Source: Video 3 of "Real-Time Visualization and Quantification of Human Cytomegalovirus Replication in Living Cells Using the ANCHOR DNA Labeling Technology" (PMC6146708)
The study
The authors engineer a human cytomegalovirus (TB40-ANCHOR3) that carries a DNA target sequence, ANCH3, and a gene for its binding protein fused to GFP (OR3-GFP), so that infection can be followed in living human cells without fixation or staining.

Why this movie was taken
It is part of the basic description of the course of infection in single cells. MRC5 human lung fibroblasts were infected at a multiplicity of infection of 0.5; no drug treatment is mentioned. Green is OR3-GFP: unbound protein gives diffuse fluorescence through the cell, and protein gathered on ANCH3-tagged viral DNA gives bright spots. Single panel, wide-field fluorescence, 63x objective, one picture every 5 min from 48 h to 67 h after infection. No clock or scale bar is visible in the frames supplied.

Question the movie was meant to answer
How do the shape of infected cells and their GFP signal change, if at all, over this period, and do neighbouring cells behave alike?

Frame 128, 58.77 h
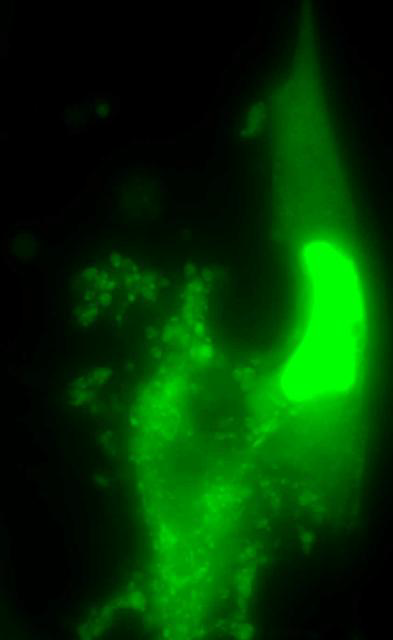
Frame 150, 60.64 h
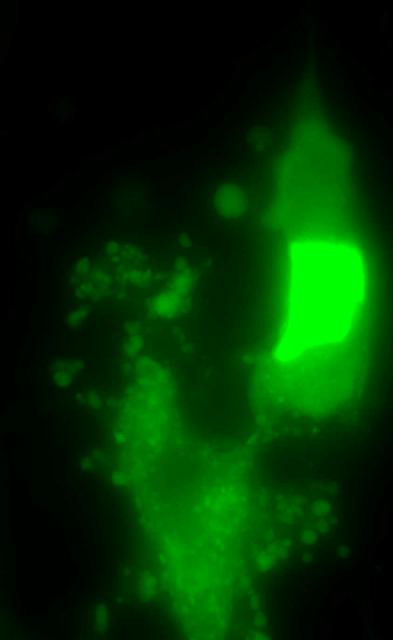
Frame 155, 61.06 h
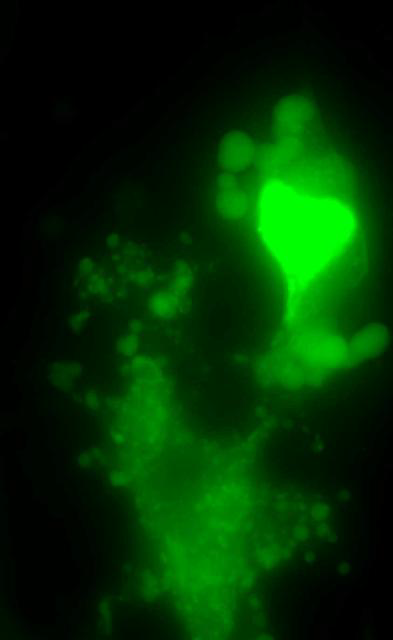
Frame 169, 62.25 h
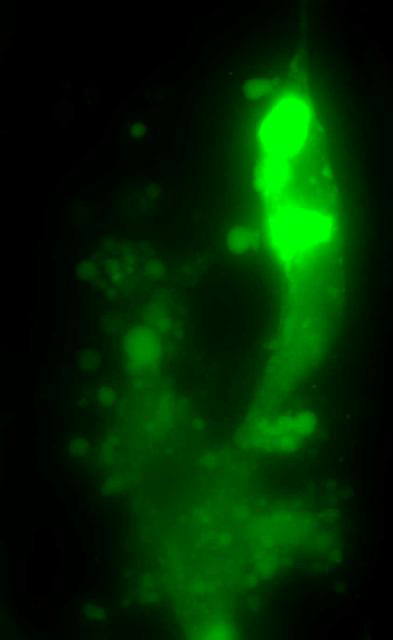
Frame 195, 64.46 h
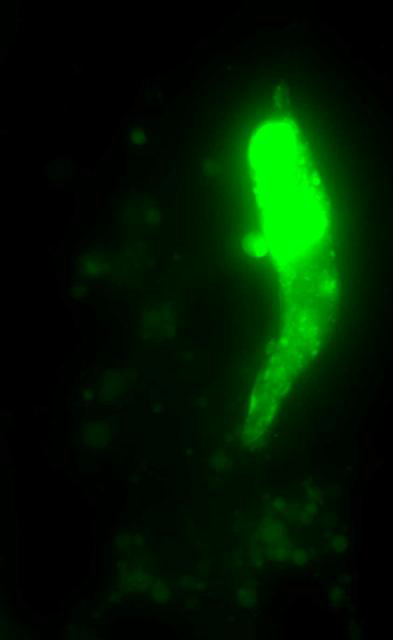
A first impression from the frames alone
Saturated nuclear-like material moves out of the main mass beyond the cell flank, returns into the upper process within about half an hour, and rejoins the block. Seen: the nucleus is one wedge at 61.06 h. By 61.57 h two touching spheres, as saturated as the nucleus, stand outside the flank while the main mass is much smaller. By 62.08 h the spheres are gone and a saturated lump fills the upper process, joined to the block by a bridge. Ordinary blebs of the same cell stay several-fold dimmer, so cytoplasm alone is an unlikely filling. Known from other work: HCMV disrupts the lamina through UL97, which could make the nucleus soft enough to squeeze. Inference: contraction pumps nuclear contents, perhaps whole replication compartments, out through a herniation and back without dispersing them. Reversible extrusion of this size is not explained by the background. Saturation leaves open a bleb filled with free reporter released from the nucleus.

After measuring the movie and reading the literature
Dying infected cell pushes bright nuclear-like material outward
In one cytomegalovirus-infected human fibroblast filmed as it blebbed and died, a third to almost half of the projected area of its very bright nuclear-like material bulged out past the cell's side and, within about 45 minutes, was gone from there while similar material filled one arm of the cell.

The decisive tests, a DNA and lamin label and unclipped intensities, are not available, so what follows shows movement of bright material and infers what it is.

A heavily infected fibroblast shortens: between frames 144 and 154 the top of its body retracts and the saturated mass becomes a wedge. In the next 5-min step, frames 155 to 156, a sphere holding 32% of the saturated area appears outside the left flank while the main mass falls from 6325 to 3661 px. The flank signal dips without reaching zero, peaks again at frames 160-161 (44% as two spheres at 161), and is gone by 165, while the upper process fills. The first reader's description holds, with two corrections: there are two pulses, and 'rejoins' means only touching at saturation. The material does not go back to its starting place.

The spheres could hold nuclear contents, or free reporter from a ruptured nucleus. Blebs at the lower end and the lower process do not brighten during frames 156-164, which speaks against a well-mixed pool. Against this, flank blebs do brighten transiently (111-137 to 209) and the lower process rises to 177 by frame 186, so some leakage is possible. Saturated area also drops by about 15% at the first exit. The reader's 'several-fold' brightness difference cannot be measured.

Video 2 shows outward movement below saturation for the most part. Over frames 26-28 a nuclear tongue becomes a necked lobe and fills the upper-left pole: bright area falls at the old site from 38621 to 8006 px and rises at the pole from 0 to 15859 px, with 25 foci, while whole-image signal is steady within 3%. It does not show return: the pole keeps a quarter of the signal to the end. The main movie's left cell releases a round body that never comes back. So displacement is seen in 2 of 3 cells filmed every 5 min and return in 1 of 3. The slower movies cannot test either.

The best reading is that nuclear contents, perhaps still in an intact but lobed nucleus, are displaced during terminal blebbing. Contraction, envelope herniation and UL97 softening remain untested.

The paper text, figures 6 and 7, and the supplement captions report bubbling and fluorescent fragments, not this movement. The nearest paper opened, PMC3206950, shows blebbing coupled to chromatin extrusion in uninfected tumour cells; apoptotic contraction breaking nuclei is also known. What is left as new is a bulk event in a late-infected dying fibroblast, with re-entry in one cell. My searches reach open papers only.

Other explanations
1. Bleb filled with free OR3-GFP released from a ruptured nucleus (about 20%). For: clipping; transient brightening of flank blebs; later brightening of the lower process. Against: lower-end blebs and lower process stay level during frames 156-164; the displaced material in Video 2 carries foci.
2. Whole nucleus with intact envelope, lobed and moved about by the shrinking cell (about 30%; this is one form of nuclear contents moving, so it overlaps with the main reading). For: material ends as one bridged two-lobed mass; a rounded, rimmed body is seen in Video 2. Against: round spheres apart from the mass in frames 156 and 161, though the gap stays at 183-201 and a dim neck cannot be excluded.
3. Apoptotic nuclear fragmentation (about 15%, compatible with the above). For: dying, blebbing cell; two lobes at the end. Against: the pieces end touching.
4. Thick cytoplasm with clipping (about 10%). For: glare, nearby blebs up to 209. Against: neighbouring blebs in the same frame are unsaturated and the main mass shrinks at once.
5. Focus or stage shift (under 3%). Against: the lower process and debris stay in place.

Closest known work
PMC3206950 (opened), the nearest: plasma-membrane blebbing coupled within minutes to extrusion of chromatin through lamina breaks into large blebs. Same: nuclear contents in large blebs, stalk. Differs: uninfected COLO 320DM and HeLa cells, small buds, DNA and lamin labelled; normal fibroblasts WI-38 and WS1 blebbed without budding; return was not described in the passages read. Left as new: a bulk displacement in a late-infected, dying normal fibroblast, and in one cell its re-entry into a cell process.
PMC8508646 (opened in passages): review; actomyosin contraction plus lamina weakening breaks apoptotic nuclei, ROCK needed for DNA in apoptotic bodies. No virus, no return.
PMC13506004 (opened in passages): HSV and HCMV entry causes tiny nuclear DNA blebs at 1-3 h. Differs: early, small, fixed cells.
PMC2625439 (abstract only): UL97 phosphorylates lamin A/C. PMC13761373 (abstract only): nuclear blebs are rupture-prone, plastic deformations.

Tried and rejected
- Halo fit outside clipped regions to estimate sphere brightness: a check printed nothing; a check preferred a sphere at least as bright as the main mass in 156 and 161, but residuals were 5-7 grey levels and it failed to discriminate in frames 167-170. Not used.
- Threshold of 110 in Video 2 merged nucleus and blebs; replaced by region boxes and a foci count, which finds 20-43 foci at the old site in frames 18-27, so it can detect them. Pole-box values in frames 14-16 include the nucleus before the cell moved.
- Return in Video 2, claimed in my first draft: dropped, because pole signal, old-site area and peak tracking do not show it.
- Left-hand cell of the main movie: a round body of unknown content rises and drifts off, without return (frames 51-72). It is the third cell in the count and is a negative for return.
- Videos 1 and 4 viewed, too slow.

